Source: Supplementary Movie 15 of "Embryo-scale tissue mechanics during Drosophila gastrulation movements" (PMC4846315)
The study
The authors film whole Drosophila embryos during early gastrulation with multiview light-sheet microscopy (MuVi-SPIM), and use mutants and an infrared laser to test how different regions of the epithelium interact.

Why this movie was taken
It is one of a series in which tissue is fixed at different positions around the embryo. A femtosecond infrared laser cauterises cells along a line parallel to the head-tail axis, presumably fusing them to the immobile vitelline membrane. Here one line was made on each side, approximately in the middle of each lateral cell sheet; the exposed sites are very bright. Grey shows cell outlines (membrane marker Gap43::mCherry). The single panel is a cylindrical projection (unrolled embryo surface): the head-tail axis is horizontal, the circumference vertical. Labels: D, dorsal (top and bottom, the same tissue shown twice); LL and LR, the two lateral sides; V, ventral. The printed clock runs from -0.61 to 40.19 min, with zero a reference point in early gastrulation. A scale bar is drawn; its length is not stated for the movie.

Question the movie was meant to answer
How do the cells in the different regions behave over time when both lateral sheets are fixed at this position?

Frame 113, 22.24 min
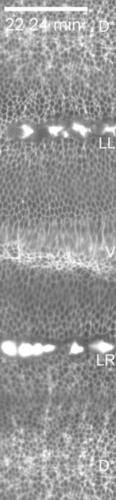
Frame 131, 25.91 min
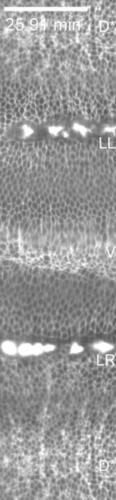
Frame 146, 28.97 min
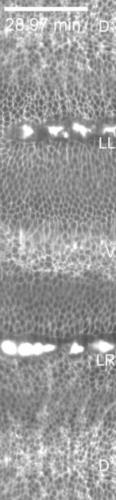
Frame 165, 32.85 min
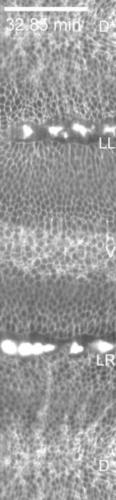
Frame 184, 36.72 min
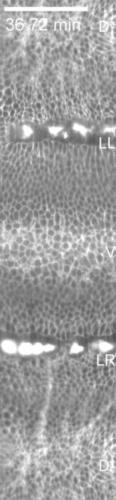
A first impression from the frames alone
Blocked mesoderm gives up its contracted state and overshoots: its surface ends larger than at the start. Seen: the band narrows to about half its circumference by about frames 88-113, then reopens. By frames 184-201 large round apices fill the ventral surface. The notes put final width at slightly more than the start and head-tail length at over 20% more, so total apical area exceeds its starting value. Inference: elastic recoil of flanks and apices could restore the starting shape but would not by itself produce a larger area. An additional process is needed, for example timed loss of apical contractility with cell shortening, mitotic rounding, preparation for the epithelial-mesenchymal transition, or stretching by neighbours. This suggests the contractile programme has a limited window that closes whether or not folding succeeds. The background predicts anchoring effects, not this second state.

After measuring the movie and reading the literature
Blocked fly mesoderm shrinks, then reopens slightly larger
In one fly embryo whose flanks were burned in place, the future muscle layer failed to fold in, stayed shrunken at about 60-65% of its surface area from about 12 to 26 minutes, and by 40 minutes had reopened to slightly more than its starting area, for reasons that this movie cannot settle.

What could not be tested comes first. The movie has no myosin, nuclei or depth; no second embryo with both burns permanently attached was available; and axial extension was not measured in an unmanipulated embryo. The course of events below is seen in one embryo. Its cause is inferred.

In a normal fly embryo the ventral mesoderm shrinks its outer surface, folds and disappears inside (Movie 1). Here both flanks are burned in place and folding fails. The stranded mesoderm contracts, waits and reopens. Tissue patches followed by optical flow fall to 0.58-0.61 of their area by frame 88, remain near that level until about frame 131 (26 minutes), and pass their starting size between about frames 165 and 184 or soon after. By 40 minutes five overlapping patch choices give 1.09-1.28. Other flow settings agree, with median forward-back error under one pixel. The burns stay fixed. The reported reopening and modest overshoot are therefore there.

The proposed reason is less secure. In the wider window the circumference recovers only to 94-104%, while head-tail length ends 12-14% above its start. Flank tissue, which stretched while the mesoderm shrank and narrowed again as it reopened, also ends with 1.09-1.33 of its area. Area above the start is thus shared with the flanks and does not by itself require a mesodermal programme. Falling ventral tension, recoil and trunk extension together are the simplest account, but the core's highest value, 1.28, leaves room for a ventral contribution.

Late ventral profiles are larger and rounder. How much larger depends on the method: 2-3-fold by watershed, 2-fold by multi-scale blobs, 1.35-fold by the finest filter. Tissue at the band's edge also enlarges. Multi-scale counts in the core drop from 160 to 104, suggesting lost cells, but the finest filter gives 156 to 149, and a flank patch falls by 19-23%. I do not claim loss. None of ten followed cells divided recognisably, so mitotic rounding is only plausible.

The paper says that phase 2 is disrupted. Its Fig. 5b plots this embryo to about 34 minutes and shows the fanning-out without comment; Supplementary Fig. 11 shows only 20 minutes. Fig. 6 was not opened. The nearest opened result is furrow regression before mitosis in Brd mutants, beside relaxation after optogenetic inhibition. What remains new is the time course and modest overshoot in one anchored embryo. Counting nuclei in 3D while imaging myosin would decide the cause.

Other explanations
1. Part of the mesoderm leaves the surface and remaining apices spread (about 12%). For: multi-scale core count 160 to 104, versus 102 to 94 and 98 to 89 in two flank patches. Against: only -4% at the finest scale; a flank patch loses 19-23% by the same method; counts recover 79 to 104 between frames 146 and 201, so apices had been unresolved; label and frame edge lower the late count.
2. Recoil alone, without loss of tension (about 10%). For: mirrored widths. Against: area is held near its minimum for about 14 min; recoil alone does not predict area above start.
3. Active ectodermal pulling, as in Brd mutants (about 15% as main cause). Untested, no myosin channel.
4. Ectoderm or mesectoderm covers the midline (below 10%). Against: left flank material returns to its starting latitude and no closing seam is seen. Single-cell links through the constricted phase are not secure.
5. Projection depth or focus: below 10% for reopening (continuous edge motion, low closure error), but it could account for part of the larger profiles. Not testable without 3D data.
6. Burn detachment: not seen, both lines stay fixed.

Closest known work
Nearest opened: PMC5693868 (keyword passages), Brd mutants: the ventral furrow forms, then regresses as cells 'appeared to be pulled out prior to mitosis'; linked to raised ectodermal myosin and lower compliance. Same: failed fold, contracted mesoderm returns to the surface beside a resistant ectoderm. Differs: genetic, and the furrow had invaginated. Its area plot (Fig. 5b there) was not viewed, so it may already show areas after unfolding.
PMC8896829 (keyword passages): optogenetic Rho1 inhibition before the transition; furrow relaxes to the initial state, constricting apices expand, flanks shrink. Differs: contractility is removed experimentally.
PMC4846315 (source, opened): reopening visible in Fig. 5b without comment.
PMC9081377, PMC7005178, PMC9187723, PMC7054018 (keyword passages): anchoring block, cauterisation method and anchors, and need to restrain mitosis; no late reopening found in those passages.
From memory, not opened: Ko, Kalakuntla and Martin 2020, constriction reversal on mitotic entry; a lead only.
Left as new: the time course of spontaneous reopening, and area of 1.09-1.28 at 40 min, in one genetically unperturbed, anchored embryo.

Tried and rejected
Cell loss as a headline: rejected after comparing all counts, since the mesoderm deficit runs from 4% to 37% with detection scale and one flank patch loses 19-23%. Counts at frames 31-131: not used as evidence of loss, apices near or below resolution. Watershed profile size as mesoderm-specific: weakened, row y 285 also doubles. Division: ten late cells followed, 0 of 10 gave a clear division, links across the plateau ambiguous. Different flow windows and step: result unchanged. Movie 14 as replicate: rejected because a burn detaches. Searches did not find the recalled mitotic-reversal paper.

